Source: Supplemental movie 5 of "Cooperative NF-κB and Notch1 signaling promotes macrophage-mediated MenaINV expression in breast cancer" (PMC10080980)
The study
The authors ask how contact with macrophages affects expression of MenaINV, an isoform of the actin regulator Mena, in breast cancer cells, and whether NF-κB and Notch1 signalling are involved. They film tumour cells carrying a fluorescent NF-κB reporter under different treatments.

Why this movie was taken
It is the control condition for the mouse line 6DT1 (mouse breast carcinoma), in a set whose other movies show cells given TNFα, Jagged1 (a Notch1 ligand) or both. Cells stably express GFP-p65 (green), a tagged NF-κB transcription factor; where the signal lies, cytosol or nucleus, is used as the readout of pathway activity. Cells were serum starved overnight and filmed live by epifluorescence, 40× objective, at 37 °C. One representative cell is shown in a single panel. The first image was taken before the control was added; then one image about every 2.5 min for 240 min. No clock or scale bar is visible in the two frames seen.

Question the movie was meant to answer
How is GFP-p65 distributed between cytosol and nucleus over four hours in a control-treated cell, and does this change?

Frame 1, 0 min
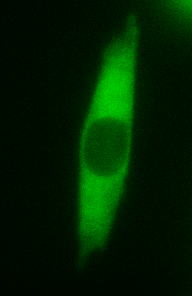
This serum-starved 6DT1 carcinoma cell is holding its NF-κB in the cytosol, the resting state of the pathway: GFP-p65 fills the cell body on both sides of the nucleus and thins to a rim along its flanks, while the nucleus stands out as a dim oval.

From other work, p65, usually dimerised with p50, is held in resting cells by IκB proteins, which mask its nuclear localisation signal and, for IκBα, export any complex that enters. TNFα activates IKK, IκBα is phosphorylated and degraded, and p65 enters the nucleus within tens of minutes. It then induces IκBα itself, which pulls p65 back out and can produce oscillations. Exclusion here is therefore probably active retention, and the even cytosolic signal fits soluble complexes. The faint nuclear signal may be a little basal p65, but epifluorescence also collects light from cytosol above and below the nucleus, so it cannot be read as nuclear p65 alone.

The cell is spindle-shaped with two tapered ends, which suggests an attached, mesenchymal-like cell; the ends are dimmer probably because they are thinner.

This image precedes the control addition, so it sets the baseline: the next four hours test whether handling, imaging or spontaneous signalling alone can move p65 into the nucleus.

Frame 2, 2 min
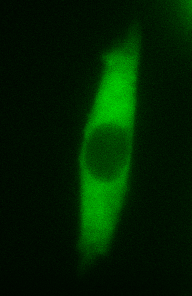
The cell still keeps its NF-κB in the cytosol just after the control addition: GFP-p65 remains bright on both sides of the nucleus, and the nucleus is as dim as before. This is only a weak test, because even with TNFα, IκBα breakdown and p65 import usually need longer than two minutes to become obvious. It does suggest that handling caused no immediate loss of retention or of the nuclear barrier.

The visible change is at one end of the cell, where the sloping shoulder has become a squarer edge with a small pointed corner, while the narrow tip beside it has dimmed. Probably the cell margin is being locally remodelled by actin-driven protrusion and retraction, with the tip thinning; a slight focus change could also dim it. The nucleus and both ends have shifted together by a similar small amount, so this is more likely displacement during the addition than migration.

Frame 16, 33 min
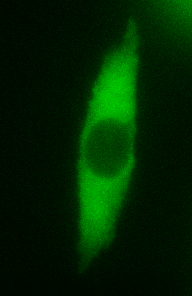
The cell has kept NF-κB in its cytosol through the first half hour of control treatment. GFP-p65 stays bright on both sides of the nucleus, and the nucleus stays dim throughout, with no brief nuclear pulse in the images taken. This is a stronger test than at 2 min: in other TNFα-treated cells, IκBα loss and p65 import are usually obvious by 15 to 30 min. Neither the control addition nor repeated illumination has therefore visibly triggered the pathway, probably because IκB synthesis and p65 export keep up with basal turnover and leakage. The cell's ability to respond still has to be shown by the treated movies.

Retention is steady while the margins stay active. The squared shoulder and its corner are gone by 7 min, small lobes and notches then come and go at both ends, and both now taper more smoothly. This supports local actin-driven protrusion and retraction. The cell body stays in place, so this remodelling has not become net migration.

A large blurred glow, probably a neighbouring cell out of focus, approaches one end at about 15 to 24 min and then draws back. No contact is visible, and p65 in this cell does not move.

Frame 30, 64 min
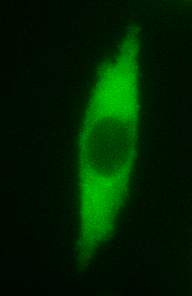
The cell is still holding NF-κB in its cytosol about an hour into control treatment: GFP-p65 stays bright on both sides of the nucleus, and the nucleus remains dim, at about a third of the cytosolic level. In other TNFα-treated cells, newly made IκBα often begins to pull p65 back out around this time, so a cytosolic endpoint could hide an earlier response. Here, no nuclear rise appears in the intervening images, which favours continuous retention over activation and recovery, although weak or very brief signalling could be missed.

The margin is more active. At one end, the slope beside the narrow tip has become a ragged shoulder, separated from the tip by a notch that is clear by 48 min and still present now. Probably actin-driven protrusion extends the shoulder while the edge beside it retracts, with adhesion holding the tip; the adhesions and actin themselves are not labelled. The nucleus and cell body stay almost in place, so this remodelling has produced neither net migration nor a visible p65 shift.

A very faint speck can be made out in the cytosol just beside the nucleus from about 40 min, too weak to identify.

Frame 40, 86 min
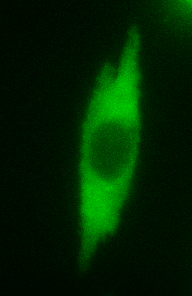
The cell keeps NF-κB in its cytosol to 86 min: the nucleus stays dim against GFP-p65-rich cytosol, and no nuclear pulse appears in between. Retention therefore holds while the cell edge is vigorously remodelled, so ordinary shape change is not enough to drive visible p65 entry.

The ragged shoulder has become a distinct lobe beside the tapered tip. The notch between them deepens by 79 min, and the lobe is broader by 81 min and still present now. Its weaker GFP-p65 signal probably reflects a thin protrusion holding less cytosol, rather than p65 exclusion. Actin assembly probably extends the lobe while the edge at the notch lags or retracts.

A rounded knob on the tip at 75 min, absent at 70 and 79 min, could be a brief bleb or a small protrusion that was withdrawn. A blurred glow, probably a neighbouring cell, has also come closer, but no contact is visible.

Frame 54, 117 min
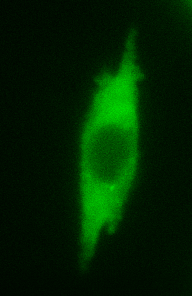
The cell still holds most of its NF-κB in the cytosol at nearly two hours, with no nuclear pulse, but the nucleus has begun to look slightly brighter: it rises slowly from about 0.36 of cytosolic GFP-p65 at 64 min to 0.43 now. The cytosolic flanks beside the nucleus widen and brighten with it. Most simply, the cell is thickening there and more cytosol lies above and below the nucleus; a little slow p65 entry cannot be separated from this in epifluorescence.

The faint GFP-p65 speck beside the nucleus becomes a clear spot by about 90 min and stays in nearly the same place to 117 min, so it is unlikely to be noise. It could be a local cluster of the tagged protein or an autofluorescent vesicle; without an organelle marker it is not evidence of NF-κB activation.

The lobe beside the tip has not lasted. It ruffles, carries a small knob at 112 min, and is a short ragged edge by 117 min, while the tip has thinned. Side projections come and go within minutes, and a notch at the opposite end deepens from 112 min, leaving a small finger. Protrusion and retraction thus probably compete at both ends, without sustained polarity or net migration. The neighbour's glow has receded.

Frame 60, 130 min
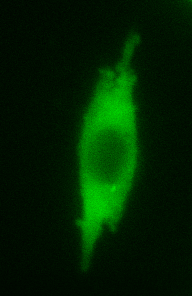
The cell still holds most of its NF-κB in the cytosol just past two hours, but the nucleus no longer stands out as sharply: its signal climbs to almost half that of the cytosol, from about a third at 64 min, and its edge softens. The flanks beside it brighten over the same period, while the cell's total GFP-p65 hardly changes. This fits cytoplasm gathering around and over the nucleus better than a TNFα-like response, although slow, partial p65 entry remains possible. The bright spot keeps its place beside the nucleus, which favours a stable cluster or vesicle there over a passing fluctuation.

The margin changes most at the tapered tip. From 126 min its outer part narrows into a thin stalk, and by 130 min it is slightly shorter and blunt-ended. Probably cytoplasm is withdrawing toward the cell body while an adhesion still holds the far end, though protrusion with little volume could look similar. The neighbouring lobe persists but keeps changing outline, and the notch between them deepens at 128 min before partly closing.

Small knobs appear on the tip at 121 min, on the flank at 126 min and near the opposite end at 130 min. The first two are gone by the next image, which fits brief blebs or small actin-driven ruffles. The cell body and nucleus barely move.

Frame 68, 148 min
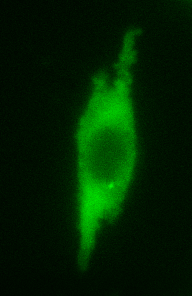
The nucleus stops brightening and holds at about half the cytosolic GFP-p65 level, peaking near 140 min and easing slightly by 148 min. Most p65 is still cytosolic. The dim nuclear area is narrower than in the first hour and fades gradually into bright flanks, as expected if a thicker layer of cytosol overlaps its sides; p65 entry alone would not narrow it. A small nuclear gain is still not excluded. The bright spot keeps its position beside the nucleus, again suggesting a stable cluster or vesicle.

The thin stalk does not collapse into the cell body. It straightens and reaches slightly further by 137 to 139 min, then its end hooks one way and the other, and at 148 min bumps line its sides. The stalk is therefore still actively protruding, probably by local actin assembly, which weakens the earlier idea of simple withdrawal from an adhered tip. The notch beside it deepens from 139 to 145 min, so retraction at its base also makes the stalk look longer.

At the opposite end, the small finger shortens to a ragged edge, while the neighbouring taper widens and holds more GFP-p65, probably because cytoplasm has filled it. The cell body stays almost in place.

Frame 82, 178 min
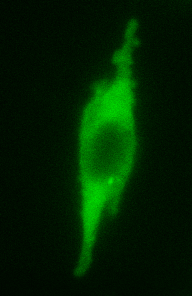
The nucleus dims again, which argues against progressive p65 entry: its signal falls from about 0.46 of the cytosolic level at 148 min to a low of about 0.41 near 167 min, then recovers slightly to 0.44. The flanks beside it dim over the same period while the cell becomes about 7% longer. Probably the cell body thins as it stretches, so less cytosol overlies the nucleus; p65 export could also contribute. The bright spot keeps its place beside the nucleus, and a fainter speck next to it is clearest at 163 min, so this may be a small group of vesicles or clusters rather than a single body.

The cell lengthens at both ends. The stalk loses its side bumps and is smooth by 167 min, then carries knobs on both sides at 174 and 178 min, probably from renewed local actin assembly or small blebs. The opposite taper grows longer and narrower and ends in a small bent foot, perhaps a new adhesion site. Beside it, the finger re-forms by 159 min, broadens at 167 min and narrows again, while the lobe next to the stalk shortens. Protrusion at opposite ends probably stretches the cell, since the body shifts only slightly.

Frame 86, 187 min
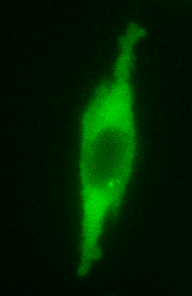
The cell still retains NF-κB in its cytosol just past three hours: the nucleus stays dim in every image while both ends are rapidly reshaped. The bright spot and its fainter neighbour stay beside the nucleus, supporting a small group of vesicles or clusters.

The stalk loses its side knobs by 181 min and is briefly shorter, with a broad, club-like end. That end is narrower and bent by 183 min. At 185 min several rounded knobs line the stalk and one sits on the nearby flank; most are gone by 187 min, when the end is forked. Their roundness and short life now favour blebs over local actin assembly: cytosol carrying GFP-p65 probably pushes out weakly supported membrane, then a rebuilt actomyosin cortex pulls it back. Small ruffles remain possible.

The opposite foot straightens to a point by 181 min, hooks again at 185 min and gains a side knob at 187 min, so it is less likely to be a stable adhesion than I suggested.

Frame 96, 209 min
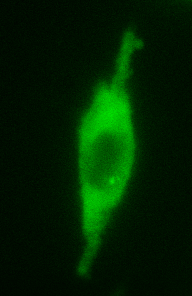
Most NF-κB is still cytosolic at about three and a half hours, but the nucleus brightens a second time, from about 0.45 of the cytosolic GFP-p65 level at 187 min to just over half at 209 min, and its edge softens. The flanks brighten too, while the opposite taper loses GFP-p65, so cytoplasm drawn back around the nucleus is again the simplest cause; a small amount of p65 entry is not excluded. The nucleus also edges toward that taper, and the bright spot and its fainter neighbour now overlap its margin. They therefore probably lie above or below the nucleus.

The cell has become more symmetrically bipolar. The finger beside the opposite taper breaks into small bumps at 192 min and has merged into a smoother flank by 194 min. Knobs return on that taper from 198 to 203 min, then its outer part narrows to a thin stalk by 209 min. GFP-p65-rich cytoplasm has probably been drawn back toward the body, perhaps by cortical contraction while the far end stays attached.

The first stalk keeps changing knobs between images, still favouring blebs, and is slimmer and slightly shorter by 209 min, with one side branch. The body barely moves, so neither end is leading migration.

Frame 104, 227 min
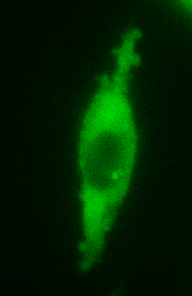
The cell still holds most NF-κB in its cytosol approaching four hours. The nuclear brightening at 209 min eases but does not disappear: the nucleus stays at about half the cytosolic GFP-p65 level, so it was not just one image out of focus. This is the wavering expected from a changing layer of overlying cytosol, and there is no TNFα-like surge. The nucleus has edged further toward the opposite taper, and the bright spot and its fainter neighbour overlap its margin.

The first stalk alternates between smooth and knobbed. It carries a large rounded bulge at 216 min, is slender and longer by 218 min, grows knobs again at 220 min, is nearly smooth at 225 min, and is shorter with knobs on both sides at 227 min. This speed again favours blebbing with cortical retraction, though ruffling or swaying out of focus could contribute.

The opposite stalk refills rather than continuing to withdraw: knobs appear at 211 min, and a broader taper forms by 216 min. Its flank holds less GFP-p65, probably because it is a thin sheet beside a thicker core. Cytoplasm there thus moves reversibly, while the body stays put. A neighbour's glow has brightened nearby, but no contact is visible.

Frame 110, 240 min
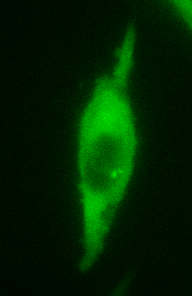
The cell ends the four hours with most NF-κB still in the cytosol, but not quite as it began. The nucleus is about 40% brighter than at 0 min, and just over half as bright as the surrounding cytosol, although the cell's total GFP-p65 has hardly changed since the first half hour. The dim nuclear area is also narrower, tilted and nearer the opposite taper, with the bright spots over its margin. Thicker cytosol around a displaced or turned nucleus probably accounts for this; slow, partial p65 entry remains possible. One cell cannot show how often others activate spontaneously, nor that this one could respond to TNFα.

The stalk loses most of its knobs by 231 min, is smooth and pointed at 236 min, bears a side knob at 238 min and is nearly smooth again at 240 min, fitting repeated blebbing and retraction.

A small GFP-p65 speck sits at the edge of the neighbouring shoulder at 229 min, lies outside it by 231 min, then persists faintly as the shoulder changes. It is probably a shed cytoplasmic fragment, or one tethered by an unseen thin fibre.

In the opposite taper, dark gaps open along the thin flank by 233 to 236 min and partly refill by 240 min, perhaps from folding sheets or fluid-filled vacuoles.

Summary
In resting cells studied elsewhere, IκB masks p65's nuclear localisation signal and helps export complexes that enter the nucleus; TNFα triggers IκB destruction and p65 import. This 6DT1 cell kept most GFP-p65 in the cytosol for 240 min, with no nuclear pulse at the 15 to 60 min typical of TNFα responses. The nucleus did not stay equally dim, however. It measured 0.35 to 0.4 of cytosolic GFP-p65 in the first hour, rose to about 0.48 near 140 min, fell to 0.41 near 167 min and rose again to just over half by 209 to 240 min. Total GFP-p65 was nearly constant after the first half hour, and the flanks beside the nucleus brightened and dimmed in step, so cytosol gathering over the nucleus is the simplest cause.

The margin was far more active. A smooth spindle at 0 min had a ragged shoulder by 64 min and a thin stalk by 130 min. Short-lived knobs, clearest from 185 to 227 min, suggest blebbing. A spot beside the nucleus, barely visible at about 40 min, was clear from about 90 min. The cell reshaped without sustained migration.

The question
GFP-p65 is mainly cytosolic throughout, and no TNFα-like translocation occurs. The TNFα-treated 6DT1 cell in the same set shows what that looks like: its nucleus rises from about 0.27 to 0.75 of the cytosolic level within about 25 to 30 min, then falls back. The control cell's changes are smaller, slower and partly reversible, but a small real nuclear gain cannot be excluded in epifluorescence. One representative cell cannot show how often control cells activate; in unstimulated fibroblasts, about 15% showed a spontaneous nuclear peak within two hours (PMC3942427). Nor does it show that this particular cell could respond to TNFα.

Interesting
1. The stalk grows knobs that vanish between images (185 to 187 min, 216 to 227 min). This could be blebbing driven by cortical contraction; I am moderately sure, since ruffling looks similar at this frame interval. Faster imaging with membrane and F-actin markers, with and without blebbistatin, would test it.

2. A spot beside the nucleus brightens from about 90 to 160 min and gains a fainter neighbour; by 209 to 240 min both overlap the nuclear margin, probably above or below it. They could be GFP-p65 clusters, lysosomes or autofluorescent vesicles. Their persistence is clear, their identity unknown. Lysosome staining, confocal imaging and a GFP-only control would help.

3. The nucleus shifts along the cell by about a third of its length between 64 and 240 min, tilts slightly, and its dim area becomes about a fifth smaller, mainly by narrowing, while the cell's ends barely move. Its brightness dips around 167 min as the cell stretches. The cell may be thickening and its nucleus being moved or turned by contraction, perhaps under starvation or light stress. I am fairly sure of the shift and less sure of the cause. A DNA marker, confocal stacks and a reduced-light control would separate this from slow p65 entry.

